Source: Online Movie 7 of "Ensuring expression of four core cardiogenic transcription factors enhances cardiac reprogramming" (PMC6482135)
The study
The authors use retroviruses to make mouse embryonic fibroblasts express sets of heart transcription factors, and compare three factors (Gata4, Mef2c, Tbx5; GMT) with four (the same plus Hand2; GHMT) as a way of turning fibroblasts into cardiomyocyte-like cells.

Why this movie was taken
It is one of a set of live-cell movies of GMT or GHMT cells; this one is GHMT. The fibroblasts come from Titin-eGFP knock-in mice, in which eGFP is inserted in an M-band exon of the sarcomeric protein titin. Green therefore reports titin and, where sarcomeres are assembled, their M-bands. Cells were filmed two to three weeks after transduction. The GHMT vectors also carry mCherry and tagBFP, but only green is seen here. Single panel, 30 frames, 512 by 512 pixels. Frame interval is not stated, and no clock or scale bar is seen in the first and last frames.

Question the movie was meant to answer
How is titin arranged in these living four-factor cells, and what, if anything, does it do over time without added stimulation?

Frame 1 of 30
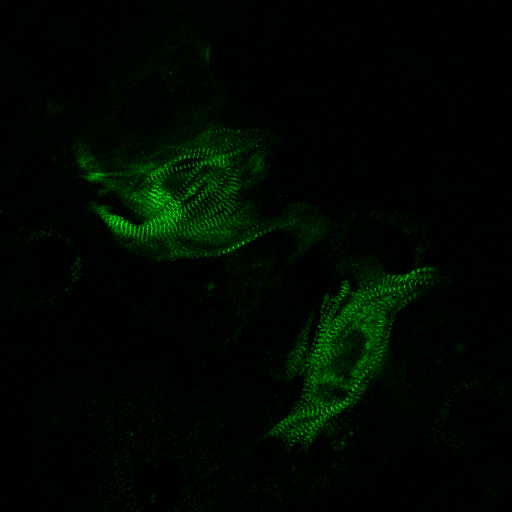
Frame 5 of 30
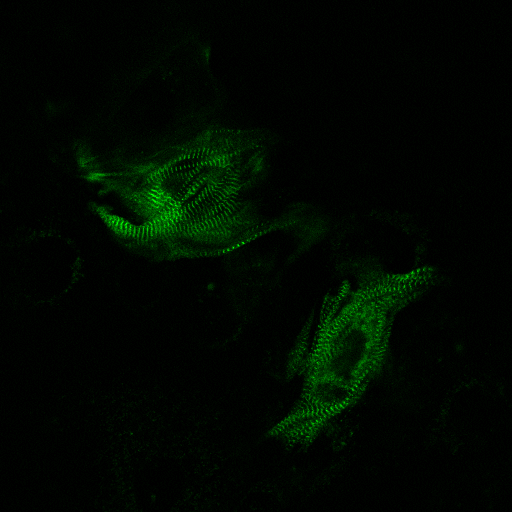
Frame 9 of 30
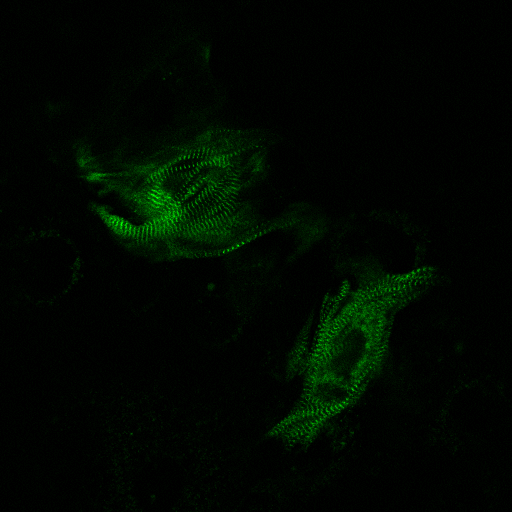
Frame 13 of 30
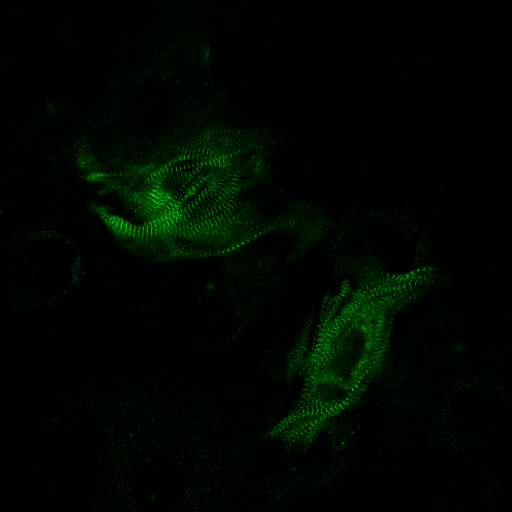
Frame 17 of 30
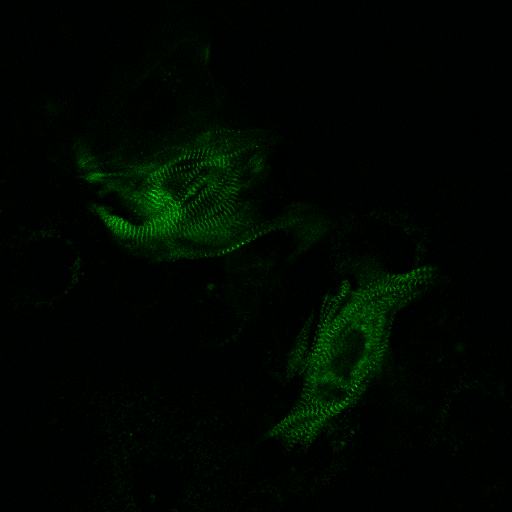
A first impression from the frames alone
Two unprompted twitches recorded in different, complementary parts of one reprogrammed cell. Seen: M-bands move by up to about half a sarcomere length in frame 4 and about a third in frame 11, and are back by the next frame, while the lower cell stays still. The moving zones barely overlap. In frame 4 the zone is cut off across the myofibrils rather than along them. Inference: a line scan probably sampled one whole-cell twitch at two moments. The alternative is local calcium release that recruits only part of an immature cell lacking a well-coupled release network. The two readings imply very different maturity of excitation-contraction coupling.

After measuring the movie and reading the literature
Half-cell twitches are mostly a scanning effect
A reprogrammed heart-like cell twitches twice on its own, and the apparent movement of only part of the cell each time is best explained by the microscope recording the picture line by line while a brief twitch came and went.

Fibroblasts turned into heart-like cells should beat unprompted, and titin-eGFP lets one watch their M-bands do so. The first reader saw two twitches of one cell, in different parts of it, and asked whether the cell contracts as a whole or in patches. The direct tests, scan timing and fast calcium imaging, cannot be run on this file, so the cause is inferred.

The twitches are real: 2 events in 30 frames of one cell. M-bands move about 2.0 px in frame 4 and 1.2 px in frame 11, with a spacing of 4.1-4.7 px, so about half and a third of a sarcomere. They are back one frame later. Injected shifts were recovered in the quiet parts.

The division into parts is mostly not anatomy. In frame 4 motion begins at rows 198-210 in 4 of 4 column strips, through bundle, knot and fan. Displacement climbs from about 0.1 to 2.4 px in 12 rows. In frame 11 the band is rows 160-212, and the bundle root is cut off at about the same row as its neighbours. A near-row profile explains 0.58 and 0.36 of the pattern, against 0.10-0.16 in quiet frames. The inference is that a downward scan sampled a short twitch at two heights. Converging vectors exclude stage jitter.

Several results count against a simple version. The best angle is -10 degrees, not 0, and 4 of 12 selected events in Movies 5-7 were not row-aligned. In frame 11 the right-hand myofibrils barely move on rows where the ring moves. Movie 5, a three-factor culture, has a spot that moves in three frames while its neighbours on the same rows do not. Whole-cell contraction is therefore about even odds.

One part of the observation is wrong. The lower cell is not still: it has 19 narrow bands in frames 3-28 against 0-1 in shuffled surrogates, and 11 of 12 tested bands exceeded the 95th percentile of motion in other frames. Their cause is unknown and no regular period was found. Lying at rows 262-447, the cell was, on the inferred scan, recorded after each upper twitch was over, so its quiet then could not show whether the two cells beat together.

The paper reports spontaneous contraction in this movie but does not dissect it, and gives no frame interval. Row-by-row distortion of moving samples is known. The twitching is expected, its partial appearance is largely a recording effect, and no conclusion about excitation-contraction maturity follows.

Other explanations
Local calcium release recruiting part of the cell: about 20-25% as main cause. For: frame 11 is a partial ring with still myofibrils on the right; Movie 5 shows a repeated local spot. Against: limits follow image rows in 2 of 2 events, and two local events would both need row-parallel limits of similar height. Calcium was not imaged in this cell.
Mixed, scan sampling of a mechanically uneven twitch: probable for frame 11 and included in the best explanation.
Travelling contraction wave moving near scan speed: under 5%, not tested.
Stage or scanner jitter: under 2%; vectors converge, and the lower-cell bands lack z>5 counterparts in the upper cell.
Noise, bleaching, focus drift, duplicated or spliced frames as cause of frames 4 and 11: under 1%.
Video compression: not tested directly; unlikely to give converging motion in one cell.

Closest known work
Nearest: PMC6482135 (opened; source), the same movie, reports spontaneous M-band contraction; does not treat partial zones or scan timing.
PMC6800441 (opened in passages; same group): real-time spontaneous contraction of Titin-eGFP M-bands in reprogrammed cells, Movies S19-22; no part-cell claim in the passages read.
PMC6079295 (opened in passages): in beating mouse heart, gives each row segment of a scanned frame its own time in the beat. Same logic; different tissue and faster scan.
PMC13289718 (opened in passages): row-by-row capture distorts moving scenes, point-scanning microscopes included. Same principle; eye imaging.
PMC13574337 (opened in passages): 67 frames/s confocal of iPSC cardiomyocytes finds stochastic sarcomere heterogeneity. Uneven motion is possible; not reprogrammed fibroblasts.
Left as new: only the reading of this movie by row, and the small lower-cell bands, whose cause is unknown.

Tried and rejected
Regular beat period for the upper cell: every period tried predicts at least one beat that should have been seen, so no rate is given. Global periodicity of the lower-cell bands: not above shuffled order. GCaMP Movies 3 and 4 as a test of whole-cell calcium: quadrant correlation was 0.9 or more in 10 of 20 selected active regions and 0.33-0.86 in the rest; regions may hold several cells and are other cells at low resolution, so not used. Whole-block correlation of the lower cell missed the narrow bands. The first M-band period estimate was implausible in one window and was redone.

